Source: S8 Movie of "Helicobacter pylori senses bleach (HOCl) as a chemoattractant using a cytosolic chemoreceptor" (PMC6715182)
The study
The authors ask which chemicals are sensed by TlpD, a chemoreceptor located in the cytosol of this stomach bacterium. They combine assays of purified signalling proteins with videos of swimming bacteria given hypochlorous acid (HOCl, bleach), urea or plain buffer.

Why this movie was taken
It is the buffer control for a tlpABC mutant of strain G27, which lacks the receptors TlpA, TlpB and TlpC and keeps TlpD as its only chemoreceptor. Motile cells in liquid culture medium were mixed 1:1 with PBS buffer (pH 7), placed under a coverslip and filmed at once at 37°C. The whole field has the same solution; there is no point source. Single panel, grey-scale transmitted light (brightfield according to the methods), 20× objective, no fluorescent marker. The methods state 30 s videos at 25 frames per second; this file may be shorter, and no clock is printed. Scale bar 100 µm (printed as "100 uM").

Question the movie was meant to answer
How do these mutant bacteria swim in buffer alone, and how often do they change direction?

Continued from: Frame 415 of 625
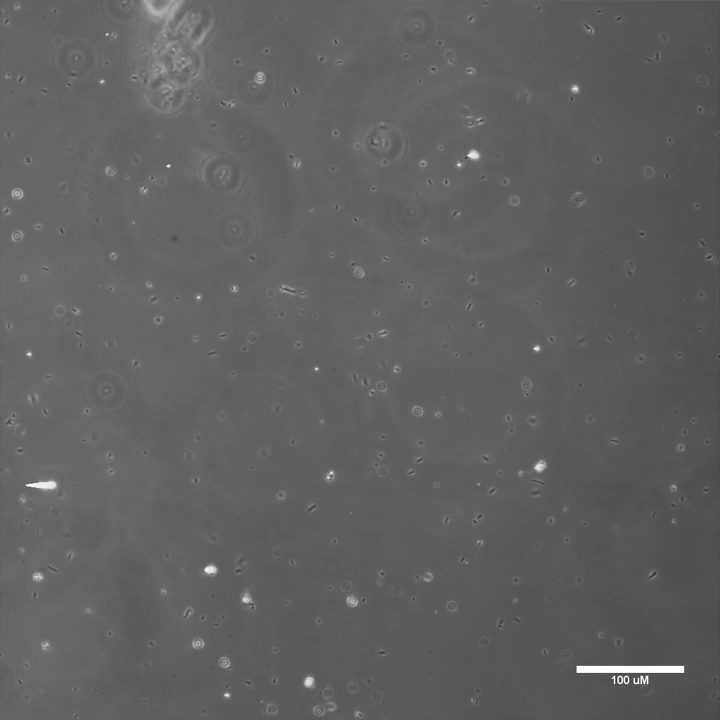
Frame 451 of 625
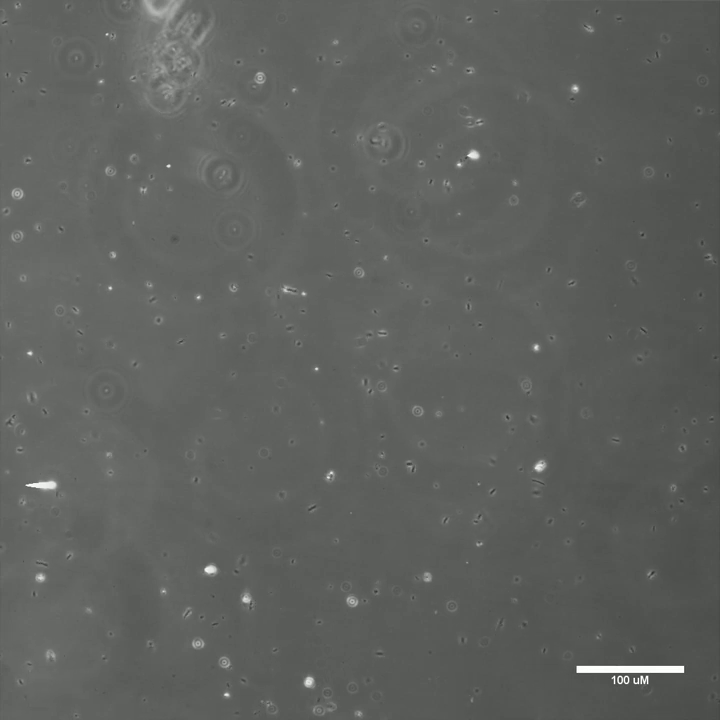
Several TlpD-only cells switch direction now, some more than once. Above and right of the end-to-end chain, a rod swims in horizontally, stops and backs out along the same line, a full reversal with no turn of its body. Far to the lower right, a pale, slightly out-of-focus cell shuttles up and down over about 8 µm, turning three times in under 1.2 s at about 20 µm/s. Such quick alternation fits CheY-P repeatedly binding and leaving the motor.

The long cell by the lower-left bright body still keeps going back. It moves steadily about 10 µm in 1.4 s, at 7-8 µm/s, and passes along the edge of the body it once left. Its return now exceeds its outward trip, so recoil on a tether no longer explains it. The bright body below it drifts onward at a similar speed, while most nearby material stays put, fitting local propulsion.

In contrast, the pale rod that left the ringed body continues its straight run toward the chain for another 76 µm at about 52 µm/s, so some motors stay unswitched for seconds.

A rod among the lower-left cells turns into a compact bright spot for about a quarter to half a second, then lies flat again in place, probably tipping up on one pole. Such tilting moves no cell forward and should not count as a direction change.

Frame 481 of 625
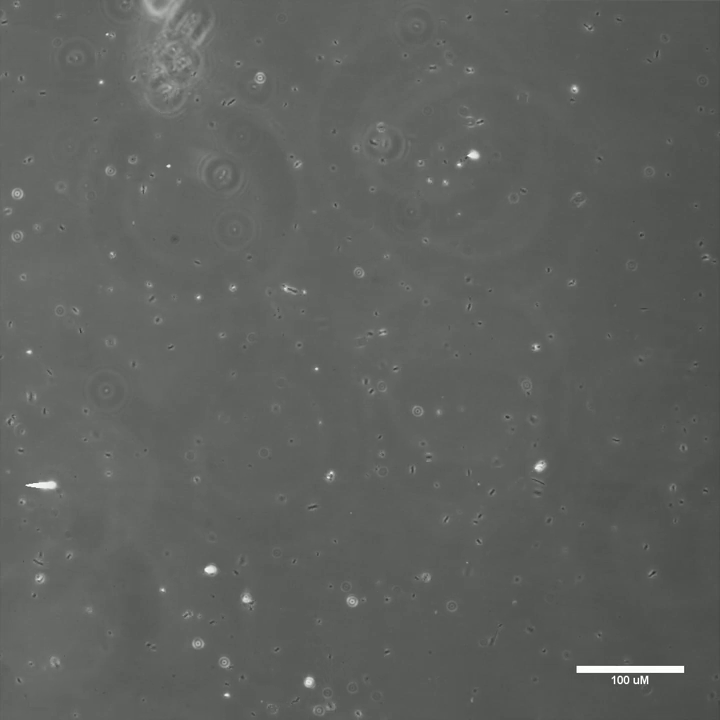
The TlpD-only rod above and right of the end-to-end chain reverses a second time and then runs. After backing out for about half a second it turns, swings onto a new heading and swims up and away for about 54 µm at near 45 µm/s. The pattern is a short backward leg followed by a long, faster run on a new course, which is how switching of the flagellar motor lets a cell reorient. Another cell, well below and right of the chain, runs about 46 µm in 0.6 s, near 70 µm/s, without turning back.

The long cell at the lower-left bright body has stalled again, ending its slow return run. It shifts only about 4 µm in 1.2 s while its body pivots by perhaps 20-30°, and it does not set out in the opposite direction. It is probably held by contact with that body or the glass, where a motor switch could go unseen.

Tilting is common among cells that do not travel. To the upper right of the chain, two neighbouring rods turn into bright spots almost in place, probably by tipping up or changing depth. A compact bright body farther right takes on a rod-like look without moving, again suggesting that some bright bodies are tilted cells.

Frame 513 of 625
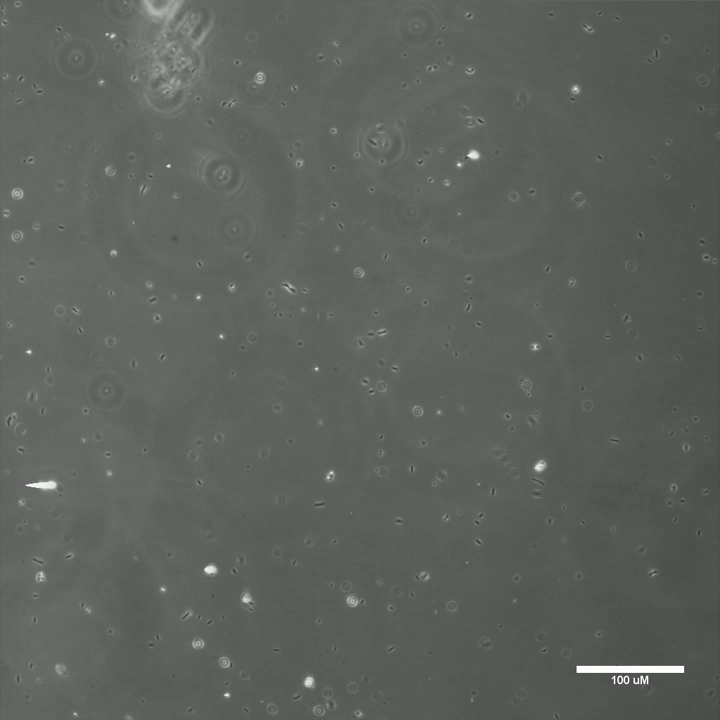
Swimming in the TlpD-only population ranges from slow, steady travel to brief, fast runs, and direction changes continue. Above and right of the end-to-end chain, a rod comes into view and covers roughly 25 µm in 0.4 s, near 60 µm/s. It then halts and starts to slip back along its own length, about 5 µm by the end of the interval, which looks like the beginning of a reversal. Far to the lower right of the chain, the pale cell that had been shuttling hangs in place, then heads back the way it came. CheY-P-driven switching would explain both.

Left of and below the chain, a rod slides about 12 µm along its own length in 1.3 s, near 9 µm/s, without doubling back. This is too far and too directed for diffusion, so weak flagellar thrust or drag near the glass is likely.

The long cell near the lower-left bright body stays stalled, with no second reversal, while the bright body below it drifts on by about 9 µm. The chain mainly tilts, and pale forms below it sharpen into cells, probably by changing depth.

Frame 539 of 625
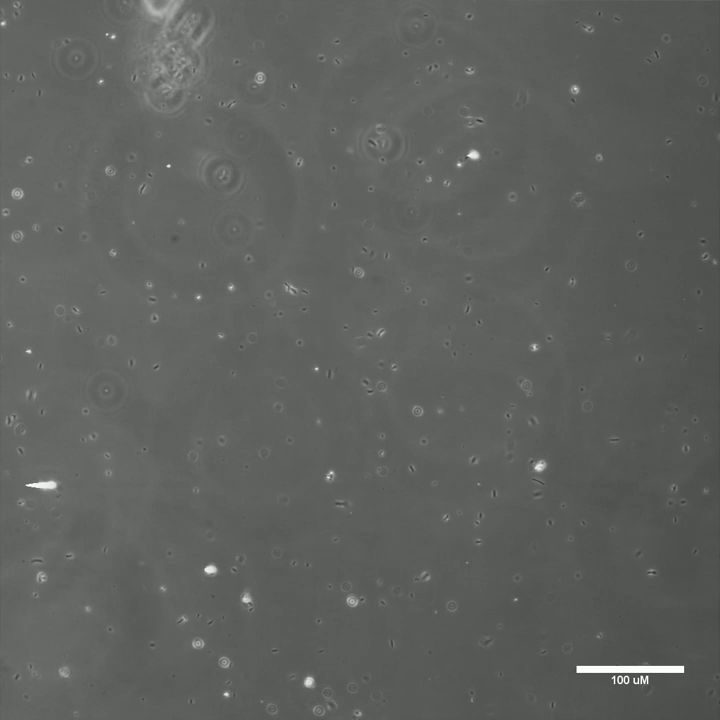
A TlpD-only cell above and right of the end-to-end chain completes a double reversal. The rod that had begun slipping back continues for about 10 µm at near 30 µm/s, stops for a moment, then swims forward again, down and to the right, at up to about 50 µm/s. The backward leg lasts roughly half a second and the body stays aligned with the path, as expected when the motor switches and switches back. Farther to the upper right, another cell also turns round and heads back at about 30 µm/s.

Fast one-way swimming continues beside this. Just below the chain, a rod sharpens into focus and travels along its own length for about 50 µm in 1.0 s, a steady 50 µm/s. Lower down, a pale cell also comes into focus, curves onto a new heading at about 50 µm/s, then stops abruptly beside a long, slow rod. It does not backtrack, so its turn looks like steering during a run and its stop perhaps like contact.

That long rod advances about 20 µm at near 19 µm/s, while the rod sliding slowly left of and below the chain keeps to about 10 µm/s. The long cell near the lower-left bright body stays stalled, and the body below it slows to about 4 µm.

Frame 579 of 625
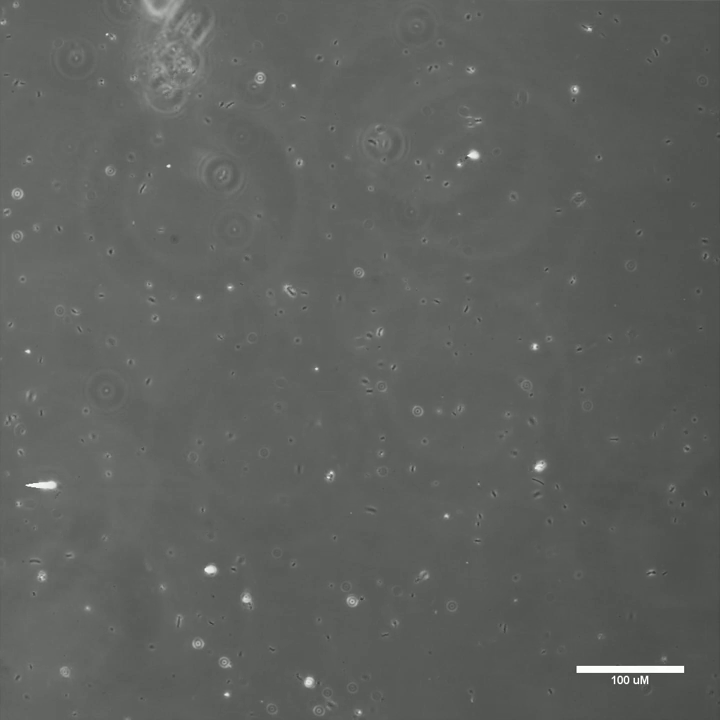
A tilted TlpD-only cell turns into a swimmer. Below and right of a compact ringed body, a rod looks like a bright spot for about 0.3 s almost in place, probably tipped on one pole. It then sets off and covers about 50 µm in 1.3 s, near 40 µm/s, flickering between bright and dark. The flicker probably comes from body wobble or changing depth as the flagella push. Release from the glass explains this start as well as a CheY-P-driven switch; it also shows that a tilted, stationary cell can still have working motors.

The cell that reversed twice above and right of the end-to-end chain now runs on in one direction, about 45 µm of it in the last 0.8 s, near 55 µm/s. The rod that came into focus just below the chain likewise keeps going at about 50 µm/s. By contrast, a pale cell beside a large ringed particle, above and right of the chain, moves up, turns and comes back over about 20 µm at near 25 µm/s, so long runs and reversals occur side by side.

Lower down, the long rod slides along its own length for about 28 µm at a steadier 17 µm/s without doubling back. The long cell near the lower-left bright body stays stalled, and the body below it has nearly stopped. Most other cells only pivot.

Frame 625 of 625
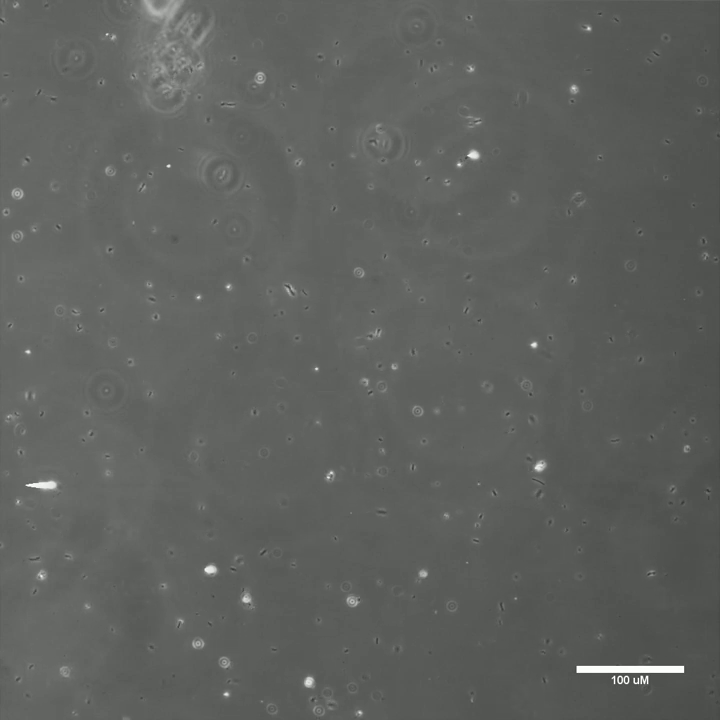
Two TlpD-only cells swim out of the same spot on separate headings, neither doubling back. They start close together to the right of a compact ringed body. One heads up and away to the left at a steady 35-40 µm/s, covering about 70 µm in 1.8 s. The other leaves up and to the right at about 50 µm/s, slows within roughly 0.6 s, then nearly halts and fades into a pale ring, probably by changing depth or standing on end. Their divergence rules out flow.

Other cells do reverse. Near the lower-right edge a rod swims down, backs up about 8 µm, then goes forward again, all within a second. The long rod lower down slides about 10 µm along its length and stalls, as with fading thrust or drag near glass. The rod that came into focus below the end-to-end chain finishes a one-way run of roughly 200 µm in just over 4 s.

Over the full 25 s, TlpD alone supports both fast swimming and regular reversals, roughly one for every 3 s of tracked swimming, with wide differences between cells. That suggests TlpD keeps CheA producing enough CheY-P to switch motors in buffer. Depth losses leave the exact rate uncertain, and any HOCl effect needs comparison with treated cells.

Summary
*H. pylori* swims by rotating polar flagella. From other work, TlpD and related receptors control the kinase CheA, and CheY-P promotes clockwise rotation and so reversal. In this uniform buffer, cells keeping only TlpD swam on unrelated headings and never gathered. At any moment about 15 cells moved faster than 10 µm/s, the quickest at 50-60 µm/s. Many of them reversed, backing along their own path with the body still aligned. One rod went out, back and out again at near 40 µm/s (about 4.5-6 s); another did so in under a second (about 12-13 s); a third backed up for half a second and then ran on (about 20-25 s). Others swam one way for seconds, one for roughly 200 µm (20.5-25 s). The long cell near the lower-left bright body left it slowly by 13 s, stalled, then returned past it by 18 s and stalled again.

Most other cells pivoted with little progress. Of those followed throughout, many shifted together up and left, typically by 4-9 µm in 25 s, so they were probably suspended in a slow flow of about 0.2 µm/s rather than stuck. That is far too slow to explain the swimmers.

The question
The movie answers this fairly well. G27 lacking TlpA, TlpB and TlpC swims well in buffer and changes direction often. Automatic tracking found about 130 candidate reversals in about 300 s of swimming; in a random check about three quarters looked real, giving roughly 0.3 per second of swimming. Slow reversals, very short ones and cells lost in depth are missed, so the exact figure depends on the threshold. The same count gives a similar rate in the wild-type buffer movie (about 0.3-0.4 per second) but only about 0.03 in the *cheA* buffer movie, so most of these turns need CheA rather than being collisions or tracking errors. In the tlpABC movie with HOCl it is lower, about 0.1, as expected if HOCl acts through TlpD as an attractant. Each comparison is one movie. The role of CheY-P is inferred.

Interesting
1. Many cells drift without swimming beside fast neighbours. They may lack flagella or enough proton motive force, or have been damaged in handling. I am fairly confident of the split, not its cause. Flagellar staining, a membrane-potential dye and viability staining of tracked cells would test it.

2. Reversal is uneven: some cells turn every half second, while others run for 3-4 s. Cells may differ in CheY-P level, or chance alone may spread run lengths this widely. One cell left slowly at about 20 µm/s and returned at about 52 µm/s (about 5-10 s), as if switching from the slower pulling to the faster pushing mode known from other work (PMC7834020). I am confident of the spread, less of its cause. Longer tracks with labelled flagella, in wild-type and *cheY* mutant cells, would separate these.

3. A bright body near the lower-left edge climbed for about 13 s, turned round and went back down, while nearby material stayed put. An attached swimmer whose motor reversed may have moved it, or it may be a tilted cell. Confidence is low to moderate. Higher magnification with labelled flagella would tell.

